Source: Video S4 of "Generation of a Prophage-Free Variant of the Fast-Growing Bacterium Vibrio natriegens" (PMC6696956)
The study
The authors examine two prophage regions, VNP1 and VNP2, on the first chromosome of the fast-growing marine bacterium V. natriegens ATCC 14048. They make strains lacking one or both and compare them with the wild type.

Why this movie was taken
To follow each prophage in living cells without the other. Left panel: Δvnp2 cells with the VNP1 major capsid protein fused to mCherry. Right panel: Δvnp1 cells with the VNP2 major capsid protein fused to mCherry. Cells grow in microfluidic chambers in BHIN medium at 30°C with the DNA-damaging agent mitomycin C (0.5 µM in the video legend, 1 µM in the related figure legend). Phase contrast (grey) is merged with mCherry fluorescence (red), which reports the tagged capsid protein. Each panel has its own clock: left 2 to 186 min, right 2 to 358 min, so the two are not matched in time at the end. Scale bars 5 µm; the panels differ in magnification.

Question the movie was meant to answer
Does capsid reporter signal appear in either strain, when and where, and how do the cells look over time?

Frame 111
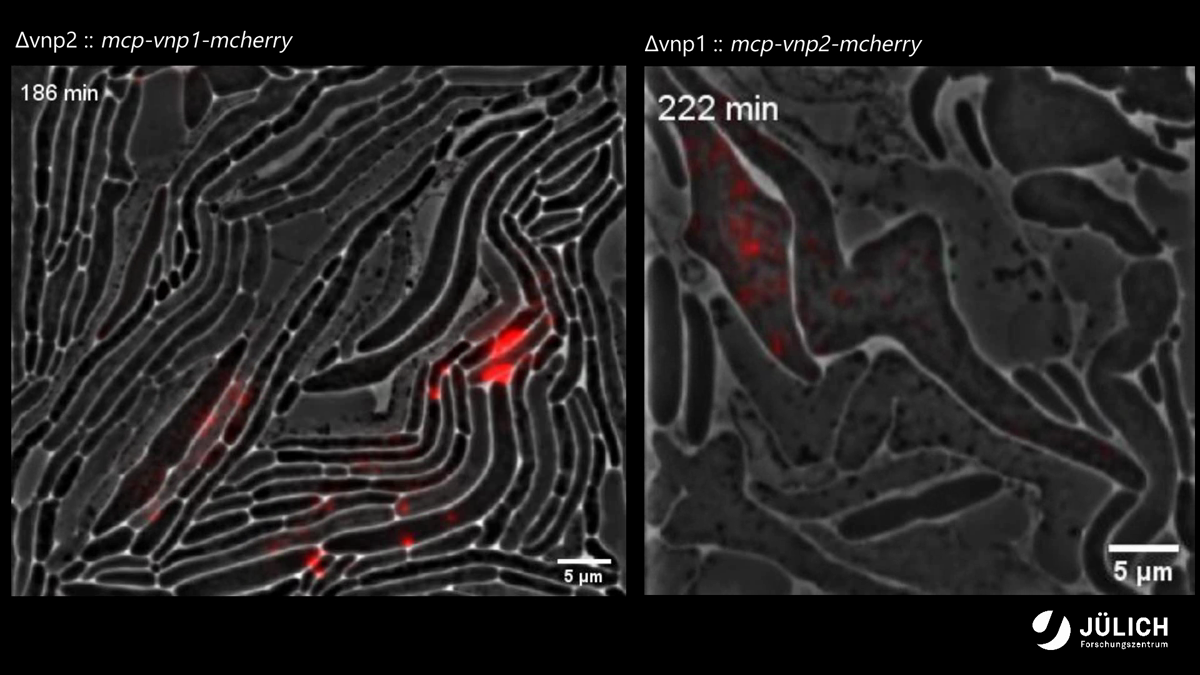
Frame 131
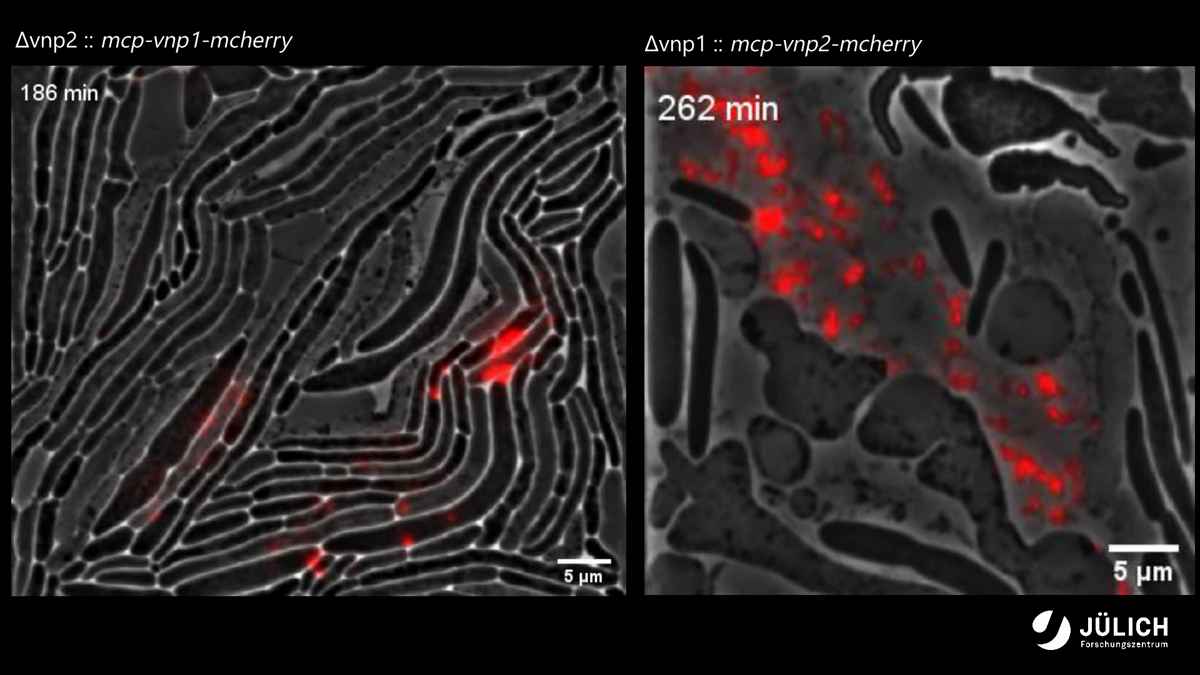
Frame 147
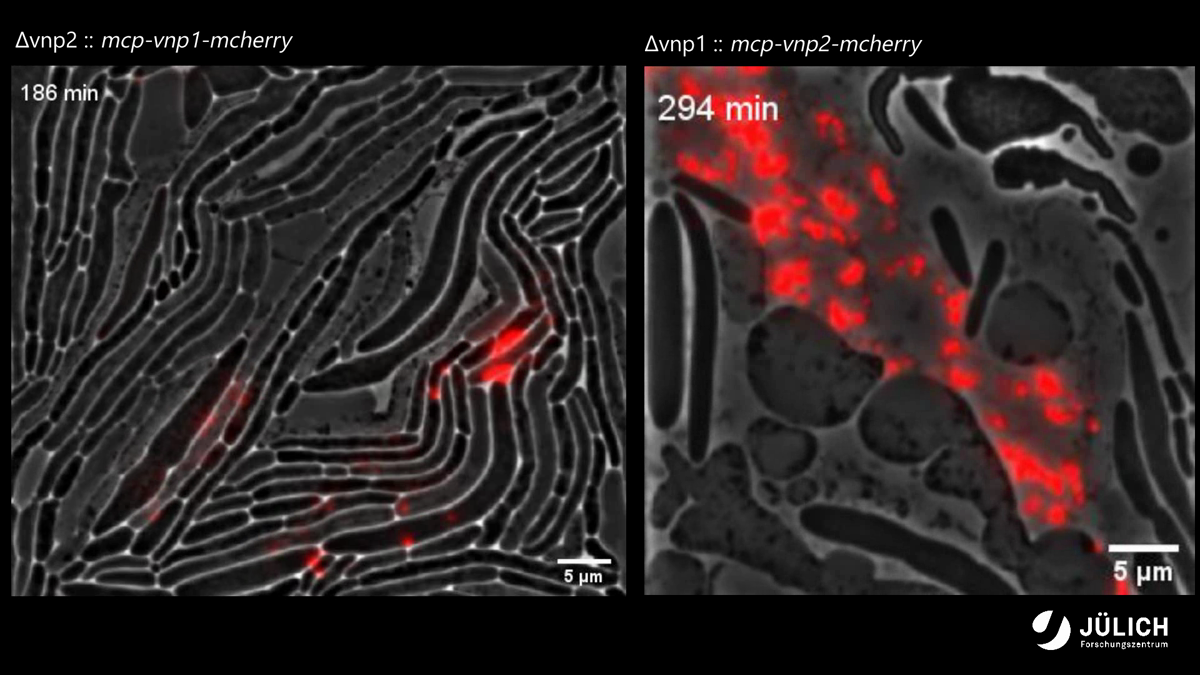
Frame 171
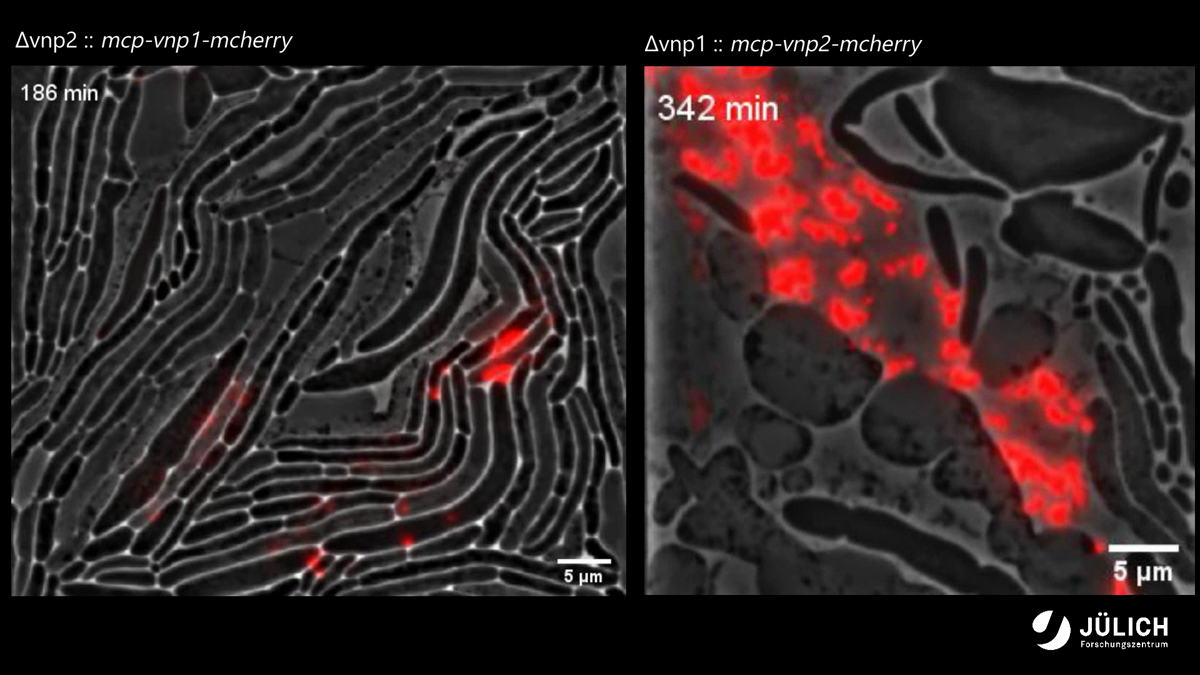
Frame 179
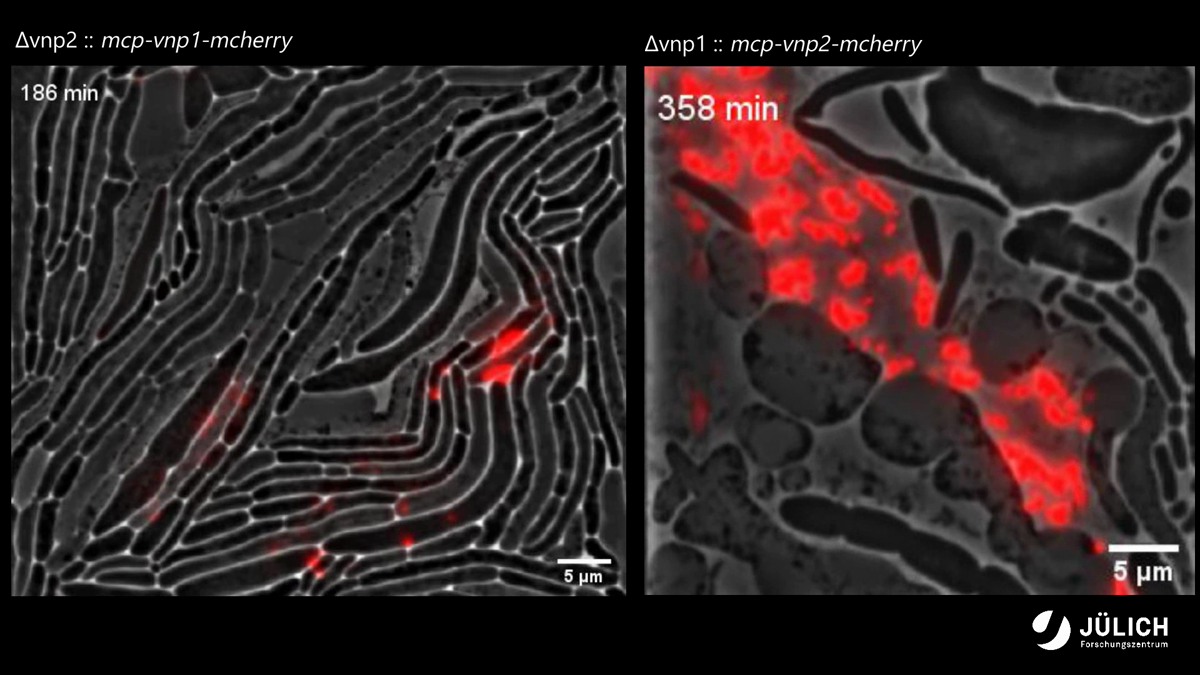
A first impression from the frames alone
VNP2 capsid residue forms immobile clumps, several curved, horseshoe-like or hollow. Seen: patchy foci are already present in the intact filaments at 234 min. After lysis, discrete clumps stay in place for about 110 min. Several look like arcs or rings, including one in the 246 to 254 min views before the display is strongly saturated. Established: free virions should diffuse away from an open lysis site. Inference: much of the tagged capsid may be aggregated, bound to membrane fragments or vesicles, or packed around excluded material such as DNA. The reporter would then partly mark stranded protein rather than released phage. Whether individual foci persist through lysis cannot be settled on these sheets.

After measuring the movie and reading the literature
Tagged phage shells stay stuck in burst-cell debris
In one movie field, all three Vibrio natriegens cells seen to burst while making a red-tagged phage shell protein left red debris behind; in the two large ones it stayed for about two hours as fixed clumps that kept getting brighter after the cells had burst, so red debris should not be read as released phage.

What the clumps are made of, and why they brighten, cannot be tested with this movie. What follows rests on one field with three labelled VNP2 cells that burst, two of them large.

All three left red debris. The two large filaments, already carrying red foci, burst between 234 and 238 min and between 242 and 246 min. They left about two dozen clumps, median 1.5 µm across, which as a group hold position within half a pixel until 358 min. The reader's observation is confirmed for those two. The third cell's debris was not tracked.

The shapes are partly confirmed. One horseshoe exists before the display saturates and coincides with a dark horseshoe in the phase image, whose darkness stayed nearly constant as the red almost doubled. In boxes placed on the debris, red lies on phase-dark material (r -0.51 to -0.66, matched by no shifted control); over a wider mask the relation was weak. Closed rings are not secure: their number depends on threshold.

One feature was missed. Debris keeps brightening after lysis, in 3 of 3 cells. Red in one filament's debris rose about six-fold from 238 to 262 min, almost without saturation. The youngest debris was still rising when the older had flattened, so a single gain change is not enough. The rise had begun before lysis, however, and red fell 17% across one lysis. Slow, oxygen-dependent mCherry maturation is the simplest account, but inferred. Late brightening should not be read as continuing phage production.

Aggregated fusion protein, capsid clusters, and tag stuck on envelope or nucleoid remnants all fit. Unlabelled debris has slightly smaller dark granules, so the scaffold may be ordinary. The black level is clipped, so dim, fast virions would be invisible; stranded tag does not show that little was released. The paper's electron microscopy found normal particles in filtered supernatant, not stated to be tagged.

Fig. 4C pictures this residue, but the text found describes only particles forming within cells followed by lysis. In the nearest study, Phollow, tagged capsid aggregates dispersed quickly after lysis; tailocins were thrown tens of micrometres. Curled membrane after lysis and mCherry-fusion aggregates are known. What is left as new is small: retention for about two hours, with brightening, in this one reporter. The VNP1 panel looks similar but was not measured site by site. Unsaturated imaging with membrane and DNA dyes, and electron microscopy of debris from tagged and untagged strains, would settle it.

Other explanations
1. Saturation, sharpening or compression makes the shapes: rejected for the one measured horseshoe and for clumps in general (present unsaturated; matched in phase). Open for small closed rings. Likelihood 0.05 for clumps, about 0.5 for rings.
2. Clusters of assembled capsids or virions, stuck together or to envelope fragments: compatible; multivirion aggregates are known in another phage, but dispersed quickly there. About 0.35 as main content.
3. Inclusion-like aggregate made by the fusion: compatible; PdhS-mCherry makes foci and refractile bodies that grow in buffer. About 0.4 as main content.
4. Tag in or on vesicles or curled membrane: the horseshoe fits and curled fragments are known, but most of those vesicles are 150 to 300 nm. About 0.2. (2 to 4 overlap.)
5. Capture of free capsids onto debris as cause of brightening: disfavoured, since unlabelled debris reads 0.0 and the ghost beside B gains only 3 levels. About 0.1; capture only by labelled debris is not excluded.
6. Display gain or lamp drift: not the sole cause (age-dependent ratio, a check, from one younger cell only). An unknown display curve could still distort the fold changes.

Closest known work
Nearest: PMC12055606 (Phollow; passages opened). Same: MMC-treated filaments, capsid foci, serpentine patterns, multivirion aggregates (also untagged). Differs: there aggregates quickly dispersed after lysis. Left as new: in 2 large VNP2 filaments, clumps fixed for about 2 h on phase-dense residue and brightening.
PMC7815802 (passages opened): tagged R-tailocins form foci and are thrown tens of micrometres at lysis; differs in dispersal.
PMC4834629 (passages opened): explosive lysis, curling membrane fragments, mCherry captured in vesicles; no capsid tag.
PMC8289217 (passages opened): vesicles from T4/T7 lysis; no capsid tag in the passages read.
PMC2957392 (passages opened): an mCherry fusion making foci and refractile bodies; no phage.
PMC3796512 (passages opened): slow, sigmoidal, oxygen-linked mCherry maturation; living cells.
PMC10710452 (not opened; abstract): prophage-driven explosive lysis in microfluidics, about DNA.

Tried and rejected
Saturation or sharpening as origin of the clumps. Frame-wise gain change as sole cause. Stage drift. Red-phase correlation over the whole debris mask gave only 0.005 at frame 119 and -0.08 to -0.18 at frames 123 to 135; local boxes gave -0.51 to -0.66. The boxes were chosen after seeing the images; cell edges in the wide mask may explain the difference, but this was not tested. The shift-null in a check contained an identity wrap and was discarded and redone in a check. The hole-counting null is too smooth and is not used. Following foci through lysis was impossible at 4-min sampling. S2 and S3 carry no fluorescence.

